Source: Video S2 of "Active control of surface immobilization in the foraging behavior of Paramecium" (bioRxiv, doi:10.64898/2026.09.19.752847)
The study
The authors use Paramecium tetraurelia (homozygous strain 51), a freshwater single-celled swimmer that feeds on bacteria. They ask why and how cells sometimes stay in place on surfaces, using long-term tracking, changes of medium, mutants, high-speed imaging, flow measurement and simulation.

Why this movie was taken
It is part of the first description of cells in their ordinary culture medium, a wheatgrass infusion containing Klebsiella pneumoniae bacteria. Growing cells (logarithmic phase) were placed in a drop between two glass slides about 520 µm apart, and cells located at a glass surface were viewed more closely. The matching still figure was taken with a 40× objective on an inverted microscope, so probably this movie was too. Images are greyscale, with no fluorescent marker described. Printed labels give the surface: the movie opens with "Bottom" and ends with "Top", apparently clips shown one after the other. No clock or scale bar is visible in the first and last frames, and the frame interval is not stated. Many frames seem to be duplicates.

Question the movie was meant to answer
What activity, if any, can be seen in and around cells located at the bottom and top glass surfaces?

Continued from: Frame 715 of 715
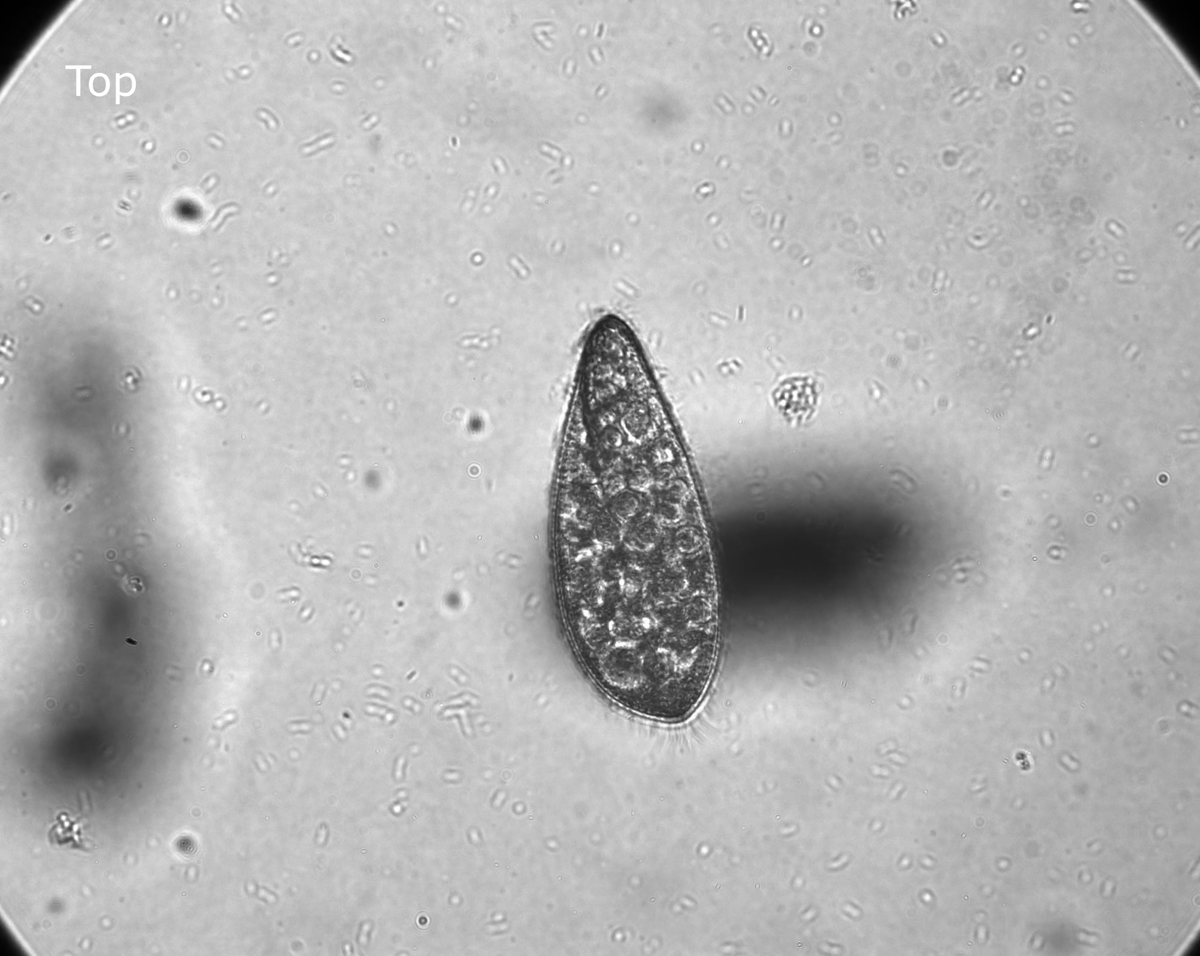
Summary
*Paramecium* lingers at glass while its cilia keep moving fluid. The body pulls water from ahead, along its flanks and out behind, as expected when forward-directed ciliary thrust is resisted by contact, adhesion or drag at the surface. Times are frame numbers, since the interval is unknown and the clips are separate.

At the bottom (frames 1 to about 520), cells hold alone or beside granular clumps, probably bacterial, while loose particles travel past and surface-bound rods stay fixed. Holding varies: cells slide and tilt (67–129), crowd around debris (131–195), keep station without a large clump (197–261), or hold, turn slightly and then glide away (327–389). At the top (about 520–715), three single cells also pump; the first creeps, turns and probably rolls (531–585), and the others slip or pivot slightly (587–715). Cytoplasm carries many vesicles, probably mostly food vacuoles, which slowly change neighbours, consistent with cyclosis. Swimmers pass without visibly dislodging residents. The currents could renew bacterial supply, but no ingestion is seen.

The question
Cells at both surfaces drive external currents while nearly stationary, and their vacuoles rearrange inside. The clearest bottom evidence is the particle that speeds up along the solitary cell's flank and slows behind it (197–245), the fragment that runs between two held cells from their anteriors to beyond their posteriors (143–195), and particles that speed up about threefold as they near a held anterior, mostly with no swimmer in view (295–325). At the top, particles follow the same front-to-back course in frames 531–585 and 587–651. Fixed rods rule out drift of the whole field.

The movie answers clearly that lingering cells are active, but only partly what that activity is. Flow along the flanks and behind the posterior points to beating body cilia, unlike the classical description of resting cells, in which body cilia are quiet and only oral cilia beat strongly (PMC8208649). Ciliary strokes are unresolved, flow speeds lack a scale, the means of holding is invisible, and feeding is not shown.

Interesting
1. Some cells swing or lift their posterior much more than the anterior moves (131–195, 651–715). Restraint may be concentrated anteriorly, though uneven thrust could also turn them. In other work, *P. caudatum* sliding on glass is held nose-down, with cilia near the wall apparently stalled (PMC6284593). Confidence is moderate. Side-view or interference-reflection imaging could map contact with the glass.

2. One cell pumps before it leaves, begins to turn in place, then glides with a recognizable vacuole pattern (327–389). Release may come from a weakened hold rather than restarted cilia. Confidence is moderate, from one event; a change in beating remains possible. High-speed imaging of cilia across many departures, alongside contact imaging, would separate the two.

3. Residents stay put when swimmers come close, even across the edge of the posterior (293–295) or just behind it (531). In other work, posterior touch speeds forward swimming (PMC8208649), so holding cells may be less mechanically responsive, or may simply not have been touched. Confidence is low. Calibrated microneedle touches to holding and swimming cells, with membrane-potential recording where possible, would test this.

